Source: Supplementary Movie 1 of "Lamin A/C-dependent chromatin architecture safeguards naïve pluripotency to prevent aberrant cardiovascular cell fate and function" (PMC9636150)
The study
The authors remove lamin A/C, a protein of the nuclear lamina encoded by Lmna, from mouse embryonic stem cells, differentiate the cells into cardiovascular cell types, and compare chromatin, gene expression, cell fate and cardiomyocyte function with controls.

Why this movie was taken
It is the control (lamin A/C present) for a set of four movies comparing control and Lmna−/− cardiomyocytes at days 8 and 10. It shows control cells on day 8 of directed cardiomyocyte differentiation, in which aggregates are dissociated and plated as a monolayer. The stem-cell line described carries an Nkx2-5-EmGFP reporter, but this is a single greyscale transmitted-light view with no fluorescence colour and no printed clock, label or scale bar. The methods describe contraction movies at days 8 and 10 on a Leica DMI8, 20× objective, 100 frames/s, for at least 30 s, but for plated embryoid bodies; whether these settings apply here is not stated. Many of the file's 310 frames are repeats (about 47 distinct), so real timing is unknown.

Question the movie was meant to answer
What movement, if any, do control cells show at day 8, where in the field, and with what extent and regularity?

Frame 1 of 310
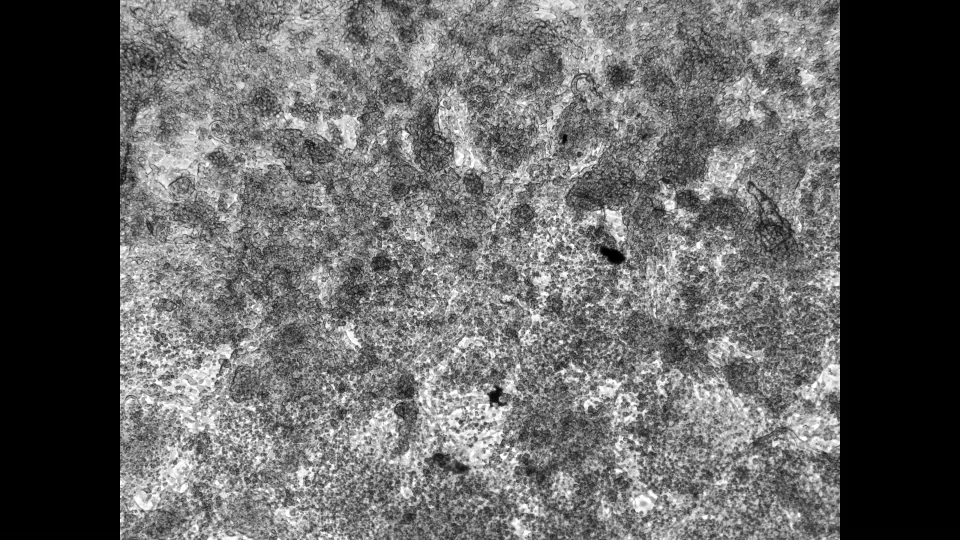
These control mouse cells, which still have lamin A/C, are eight days into directed cardiac differentiation and have formed a crowded, nearly continuous sheet. Dense multilayered patches, dark because thick tissue scatters transmitted light, merge into areas where small rounded cells can be picked out, with a few thin gaps between them. The very dark compact bodies are probably dead-cell clumps or debris, useful mainly as passive markers if the tissue beneath them pulls.

In cardiomyocytes generally, a spontaneous action potential lets calcium in through L-type channels, ryanodine receptors release more from the sarcoplasmic reticulum, and myosin pulls on actin in the sarcomeres until SERCA clears the calcium. Gap junctions pass the excitation on and adherens junctions the force, so a coupled sheet can beat as one and tug non-muscle neighbours along. Lamin A/C lines the nucleus, tethers chromatin and helps restrain lineage genes; this control sets the contractile baseline for cells lacking it.

A single frame cannot show whether the sheet is contracting or at rest, and without the Nkx2-5 reporter signal or visible striations, cardiomyocytes cannot be told from other cells. The confluence would permit coupled beating; repeated, reversible displacement would be the evidence for it.

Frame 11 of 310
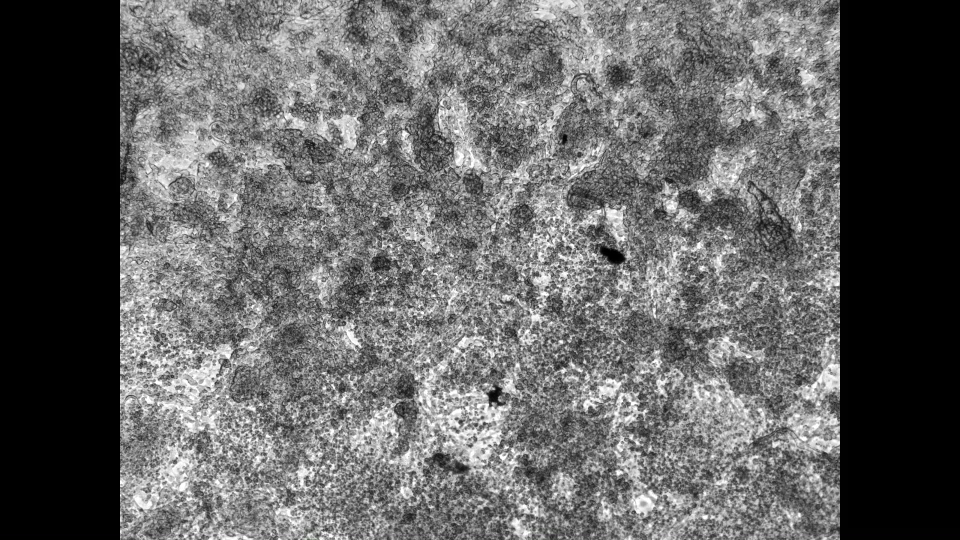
The sheet is probably relaxing from a contraction that was already under way in the first frame. Tissue spreads outward from several foci: the dense lobe bordering the small gap above the large dark body lengthens, gaining about 5% in area, the gap widens, and the thick tissue behind the lobe slides back by less than half the width of a small cell. The parallel creases that appear across the lobe's rounded end therefore belong to its longer state. Similar recoil occurs in a dense patch beside the smaller, star-shaped dark body, in tissue beyond the large dark body and in outlying patches. About an eighth of the sheet moves clearly. The large dark body stays put, which excludes drift of the whole dish, while the star-shaped one shifts slightly with its neighbours.

Underneath, falling cytosolic calcium would let myosin release actin, so that stretched cells and matrix recoil. Two states cannot separate this from slow spreading, and a change in height could also redraw the creases. A return of the inward movement would be decisive.

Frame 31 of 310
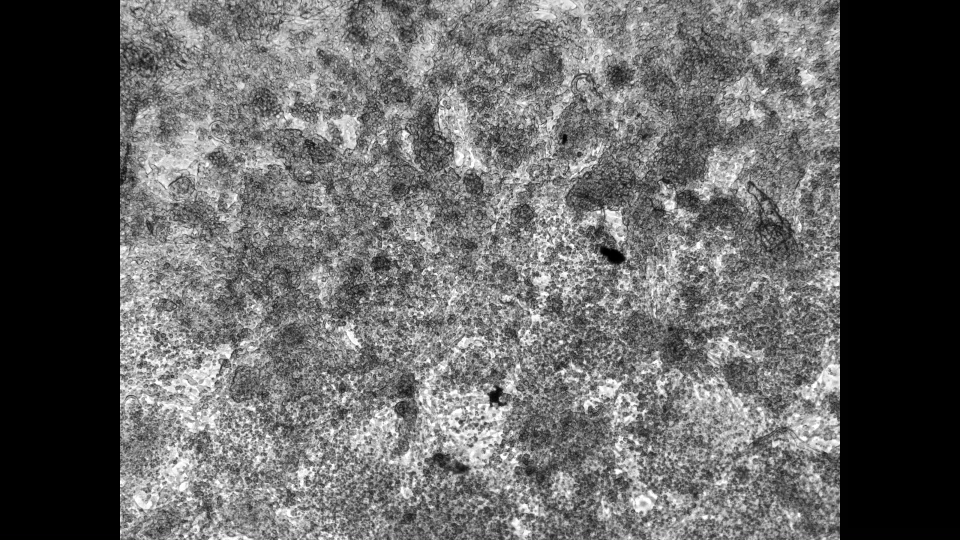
Several parts of the sheet now contract together, as expected of beating cardiomyocytes. The lobe shortens, losing about 5% of its area, its creases fade to a dark streak, and the gap beside it narrows as thick tissue behind the lobe draws toward it. The dense patch beside the star-shaped dark body pulls inward by about 3%, and tissue beyond the large dark body and farther out behind the lobe moves in too. That reverses the earlier spreading, so the movement is elastic and repeatable.

Probably calcium release has engaged myosin in several coupled groups, and the creases vanish because shortening tissue thickens or changes height. Calcium is not visible, and some of these areas may be pulled passively. The broad band of sheet between the gap-lined column and the star-shaped body scarcely joins in, so not all the tissue follows this beat.

The pose holds through the first two thirds because a new picture arrives only every ten frames. The hold shows a rest lasting at least two samples, but the contraction's length cannot be read.

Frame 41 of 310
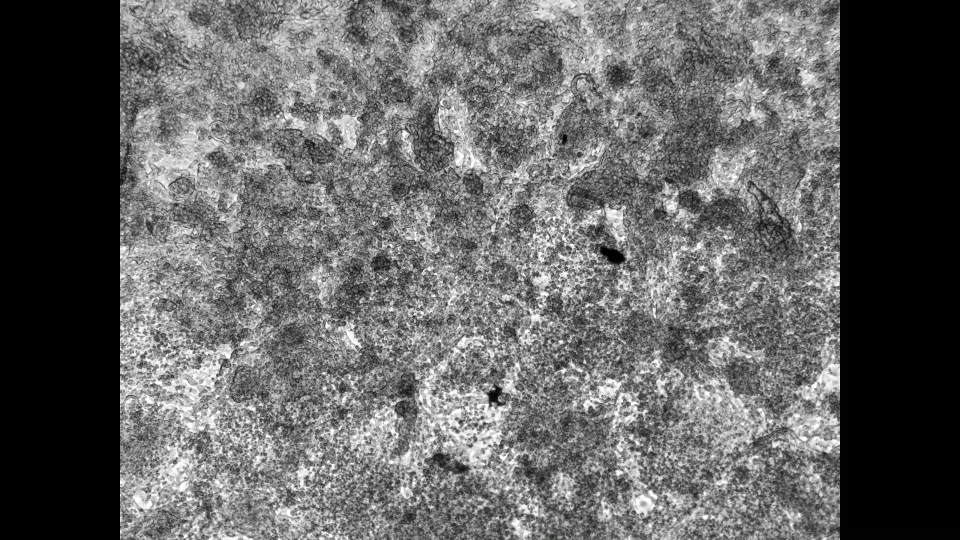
The contracted foci have let go again, with the lobe returning to its longer, creased shape and the gap beside it reopening. Tissue behind the lobe, the dense patch beside the star-shaped dark body and the tissue beyond the large dark body all slide back with it. The poses match those before the contraction closely, so little lasting deformation remains after this beat.

Probably cytosolic calcium has fallen, cross-bridges have detached, and matrix and stretched cells have recoiled. The lobe's folds return to the same site at rest, which suggests that its free end is slack when nothing pulls on it and is smoothed when the tissue shortens. An outlying patch at the far corner, on the column's side, has not yet returned to rest and has shifted sideways instead. It may lie later on the conduction path, or have its own pacemaker. One complete cycle makes beating likely; its recurrence would test for rhythm.

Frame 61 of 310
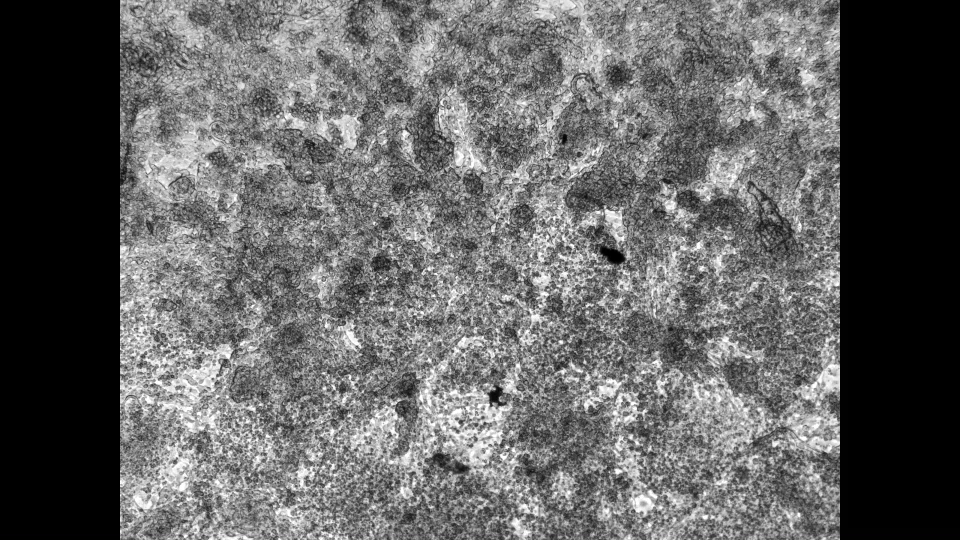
The lobe-side tissue contracts again, after resting through the first part of the interval. The lobe shortens by about 3% of its area and its creases fade, the gap narrows, and the dense patch beside the star-shaped dark body and the tissue beyond the large dark body draw in as they did before. The large dark body keeps its place within a rounded island of sheet that hardly moves.

The thick tissue farther out behind the lobe takes part much less than it did in the previous contraction. Probably the beat has been caught at a different phase, when that outer tissue has already recoiled or has not yet shortened; weaker local activation would look the same. The recurrence after an intervening rest fits calcium-driven beating much better than remodelling. With the contraction already under way at the start, this is the third seen here, about thirty frames after the second, although beats falling between sampled pictures would be missed.

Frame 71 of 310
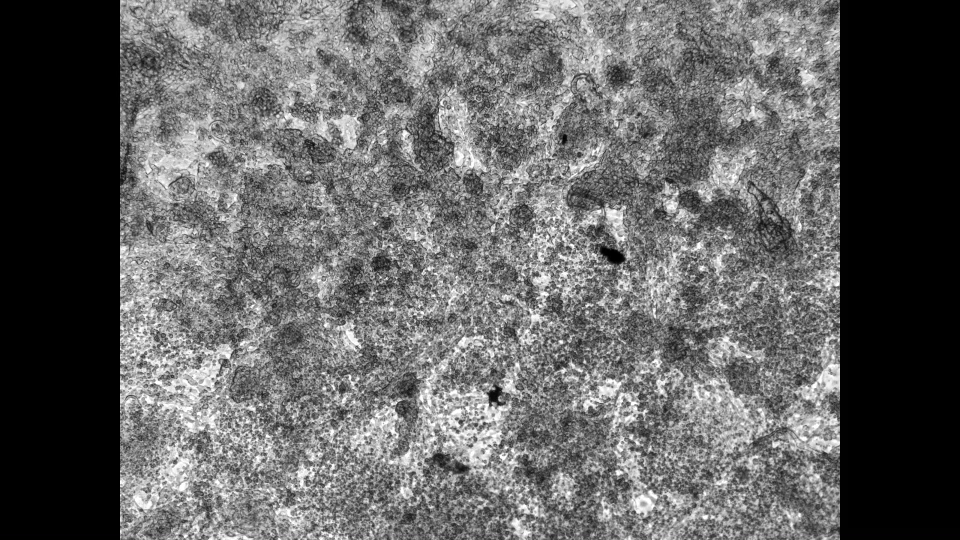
The lobe-side tissue has relaxed once more, its creases returning at the free end and the gap reopening, while the dense patch beside the star-shaped dark body recoils. At the same moment the outlying patch at the far corner draws together. It is therefore out of step with the lobe, through late excitation along a poorly coupled path or its own pacemaker.

The column-side band also changes, but differently: compression in its lower part eases while tissue nearer its middle draws together, by small shifts that continue rather than snap back. This could be a slow, sustained contraction spreading through the band. It could also be fast beating sampled at almost the same point of each cycle, so that successive pictures show only small advances. No calcium signal is available to decide. Either way, muscle activity probably extends well beyond the lobe.

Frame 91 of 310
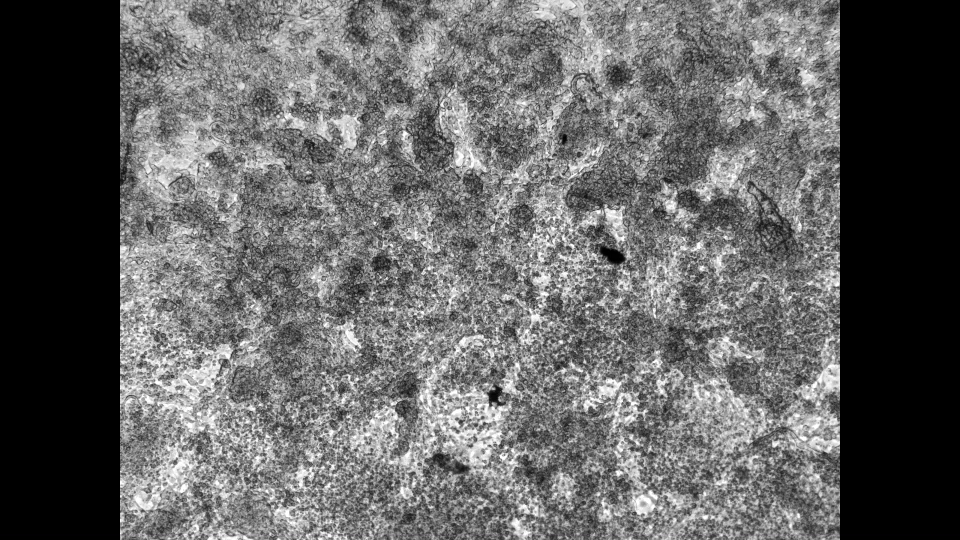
Different parts of the sheet are now clearly at different phases. The far-corner patch relaxes first and the lobe is still creased and at rest; by the end of the interval the lobe has shortened slightly and its creases have begun to fade, while an outlying patch at the sheet's edge, on the column's side, contracts strongly. The thick tissue farther out behind the lobe and the net-like strip to the side remain at rest. The lobe's movement is about half as large as in its earlier contractions.

Probably the lobe's beat has been caught while partly developed or partly spent, because excitation reaches these groups at different times. Separate pacemakers in poorly coupled islands would do the same.

The column-side band keeps changing in small steps: its lower part spreads, its middle draws together, and the column starts to shift toward its base. Compression thus appears to pass from the lower band toward the column, either as a slow wave or as successive beats sampled slightly later in their cycle.

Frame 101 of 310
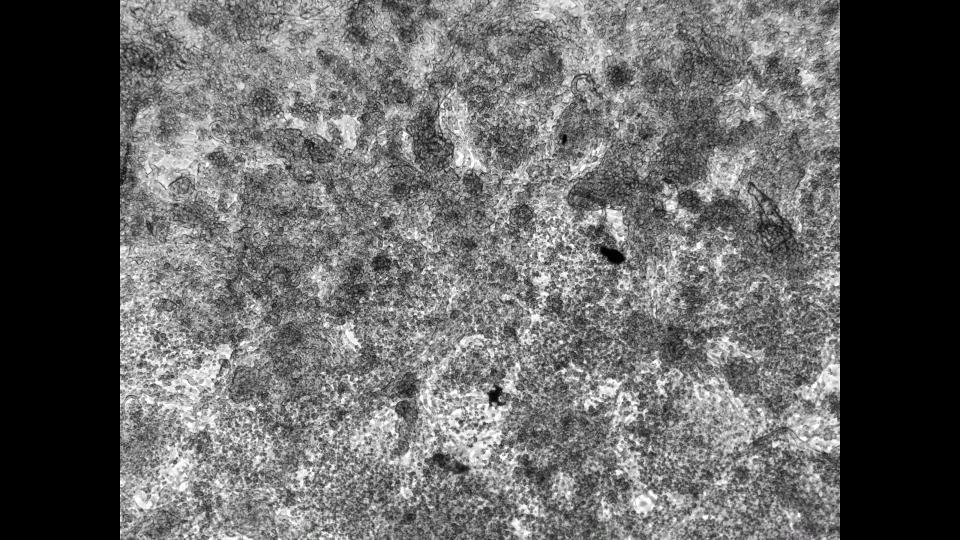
The lobe-side contraction has become fuller and wider. The tissue behind the lobe now draws together by about 3%, the lobe shortens and its gap narrows, and the net-like strip compacts by about 1.5% where it had been at rest. The thick tissue farther out behind the lobe, the tissue beyond the large dark body and the far-corner patch have joined in, while the outlying edge patch has released.

If the two pictures belong to one beat, excitation probably reached the lobe before the strip and outer tissue, or these areas developed force more slowly. A beat hidden between pictures would break that sequence, so the order is provisional. The broad participation argues for several groups of cardiomyocytes linked through the sheet rather than one buckling lobe.

On the column's side, the band's compression moves farther from its lower part and the column continues shifting toward its base. That change remains gradual, unlike the abrupt lobe-side contraction.

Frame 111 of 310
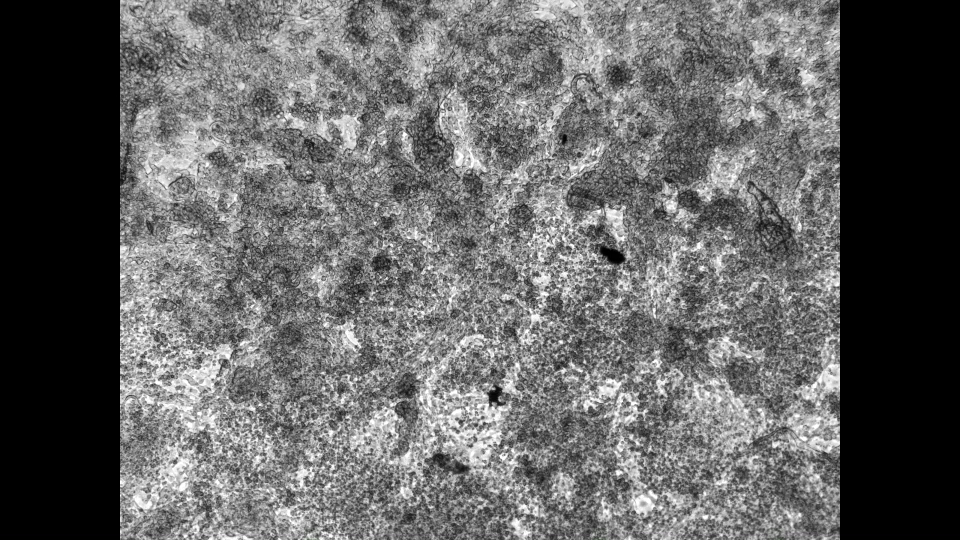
The lobe-side tissue relaxes abruptly. The lobe lengthens and regains its parallel creases, the net-like strip spreads back to its resting shape, and the thick tissue behind the lobe and the tissue beyond the large dark body recoil. The far-corner patch releases too. Near-complete return across all these areas indicates elastic recovery between contractions, probably as calcium is cleared and cross-bridges detach.

The column-side band does not recoil with them. Its lower part goes on spreading while the column shifts a little farther toward its base, continuing the gradual change of the preceding pictures. A passive pull from the lobe should have reversed when the lobe let go, so this side probably has its own source of force or its own timing. A slow contraction and fast beats sampled nearly in step both remain possible. Most of the rounded islands between these moving bands stay still.

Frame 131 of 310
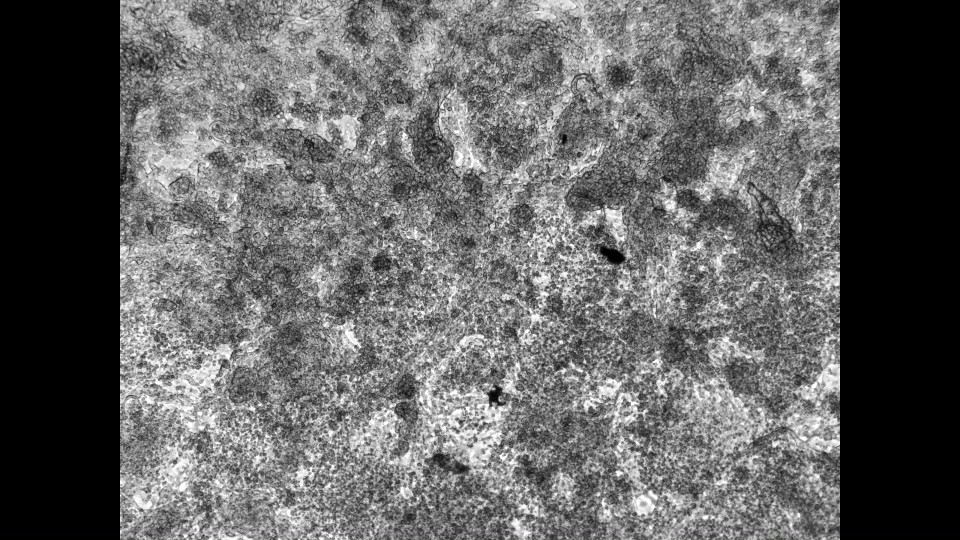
The lobe side passes from rest into another contraction. Its creases persist until the last picture, when the lobe shortens by nearly 4% of its area, the net-like strip compacts and the thick tissue farther out draws in. Tissue beyond the large dark body moves less than it did in the previous contraction. Before this, while the lobe still rests, an outlying edge patch contracts alone and then releases, so it leads the lobe here or follows another beat.

Probably calcium-triggered shortening reaches these patches at different moments, because conduction between them is weak or because more than one pacemaker is active. Passive pulling cannot easily explain an edge patch that moves while the tissue between it and the lobe is still.

The column has now moved about a quarter of a small cell's width toward its base and drawn together slightly, as tissue in the band below also shortens. Its steps have become small, suggesting it is near the extreme of its movement.

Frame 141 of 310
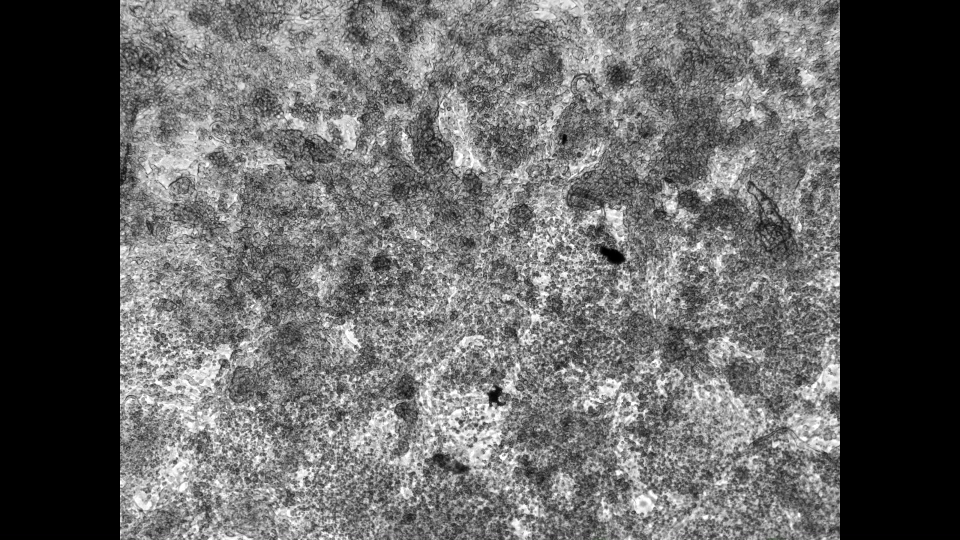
The lobe side relaxes again: the lobe lengthens, its creases return with a sharper rounded end, the net-like strip spreads, and the thick tissue behind both recoils. The complete return to the earlier resting pose again favours elastic beating over gradual rearrangement.

The column-side band changes at the same time, but is still working through its own sequence. Tissue at its middle, which had been drawn together, spreads, and the column loses its compression without yet moving back from its base. Probably compression is passing onward from the middle of the band, as cells there release while neighbours beyond them shorten. If this is a slow wave, its relaxation is far slower than the lobe's; if it is a beat sampled a little later in each cycle, its real speed may be the same. Either interpretation makes this a muscle region, rather than a quiet sheet dragged by the lobe.

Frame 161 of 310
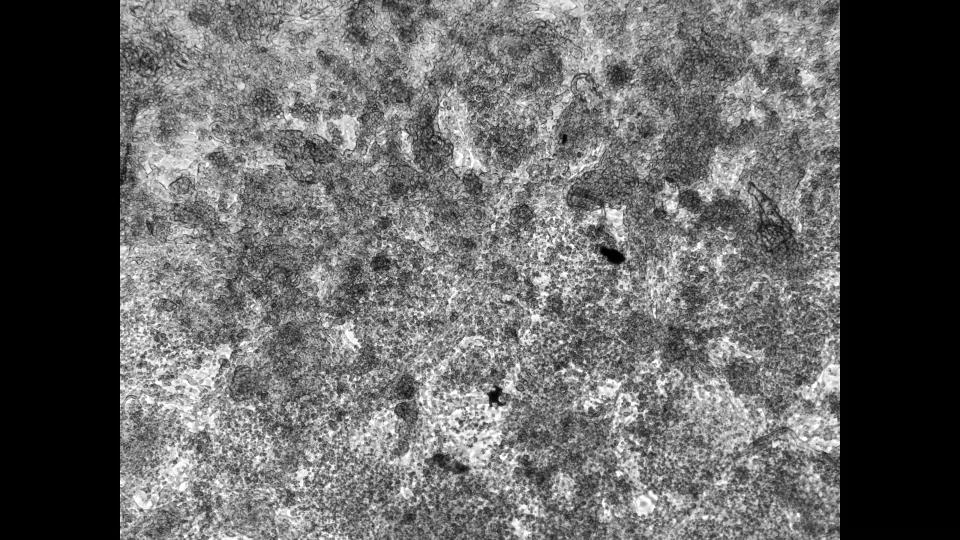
The column recoils while the lobe stays at rest. The dense column beside the elongated gap moves back from its base and lengthens, and the band below it spreads, reversing the gradual shift that had built up before. Its compressed state is therefore probably the contracted one. The lobe keeps its creases throughout, so passive recoil from the lobe cannot drive this change.

By the end, contraction has begun elsewhere: the net-like strip compacts, and the thick tissue farther out draws together and stretches the tissue just behind the lobe. The lobe itself has not shortened. Probably excitation reaches this outer tissue before the lobe, or the outer tissue beats separately.

Two phases are thus visible in one sheet, with the column side finishing its release as the strip side contracts. Weak coupling between cardiomyocyte groups would allow this, and non-muscle cells lying between them could slow conduction.

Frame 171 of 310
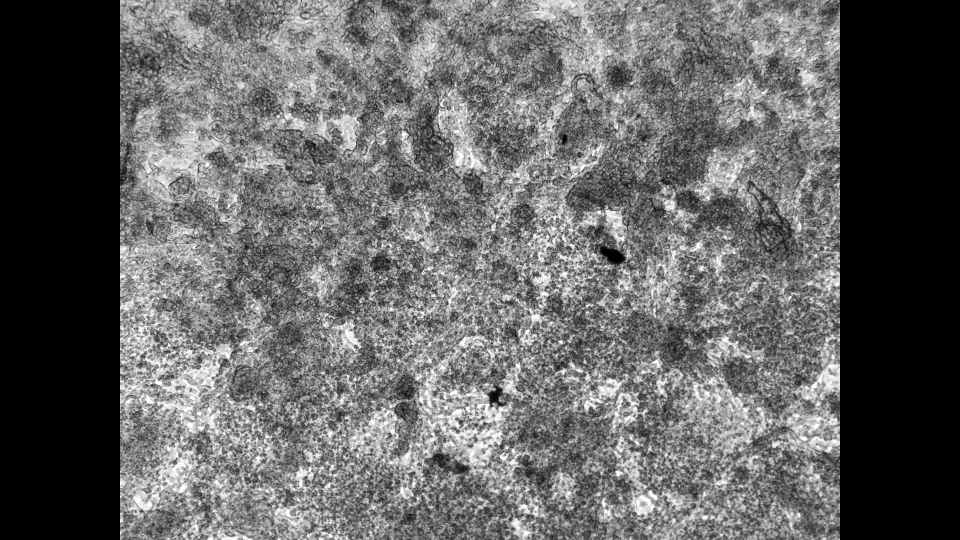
The lobe now contracts, more strongly than in any earlier beat. Its creases smooth out, its area falls by about 4%, the gap narrows, and thick tissue behind it converges by roughly half a small cell's width. Meanwhile the net-like strip, compact just before, spreads again, and the thick tissue farther out behind the lobe largely releases. Contraction has therefore moved from the outer tissue to the lobe between two successive pictures, if no beat was hidden between them.

Probably excitation spreads to the lobe from that side, and the strongly shortening lobe pulls its relaxing neighbours toward it. Tissue beyond the large dark body and outlying corner and edge patches also draw in, so several groups are active near this phase.

The column keeps its resting, longer shape. Even the strongest pull at the lobe does not move it, which supports a separate source of force on that side. The large dark body again stays put inside its quiet island.

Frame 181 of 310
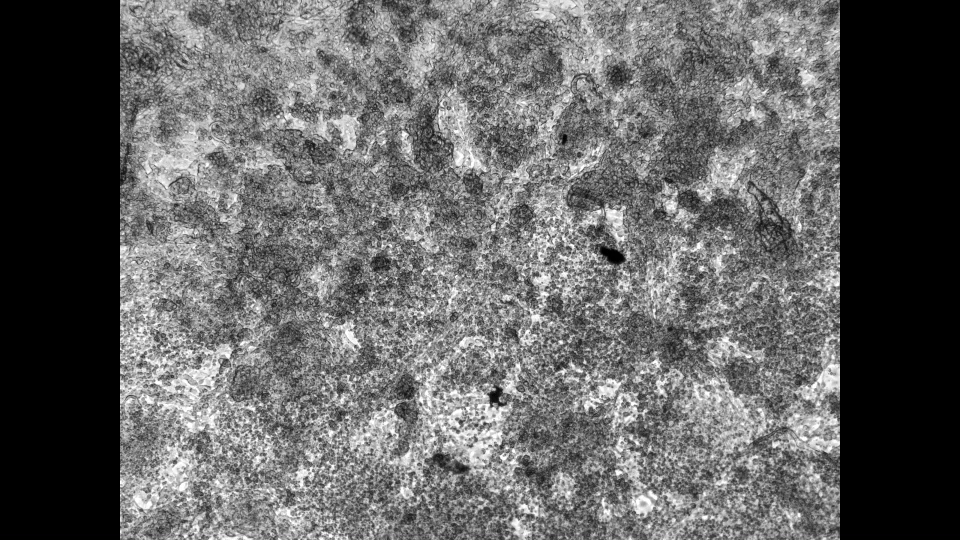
The lobe recoils from its strong contraction, its parallel folds returning as the rounded end extends and the gap widens. Tissue behind it slides back, and the outlying corner and edge patches release. The tissue beyond the large dark body relaxes only partly, so it lets go later or has been pulled by a neighbour that is still shortening.

That neighbour may be the dense patch beside the star-shaped dark body, which is now drawing together slowly and shifting its dark marker slightly with it. Its timing has changed: earlier it contracted abruptly alongside the lobe, but now it shortens as the lobe relaxes. Probably it is excited over a variable path, or by a pacemaker running at a different rate.

The dense column remains in its resting shape through both the lobe's contraction and release. Its movement is not tied to the lobe at this point, and the column's own activity is either paused or not being caught.

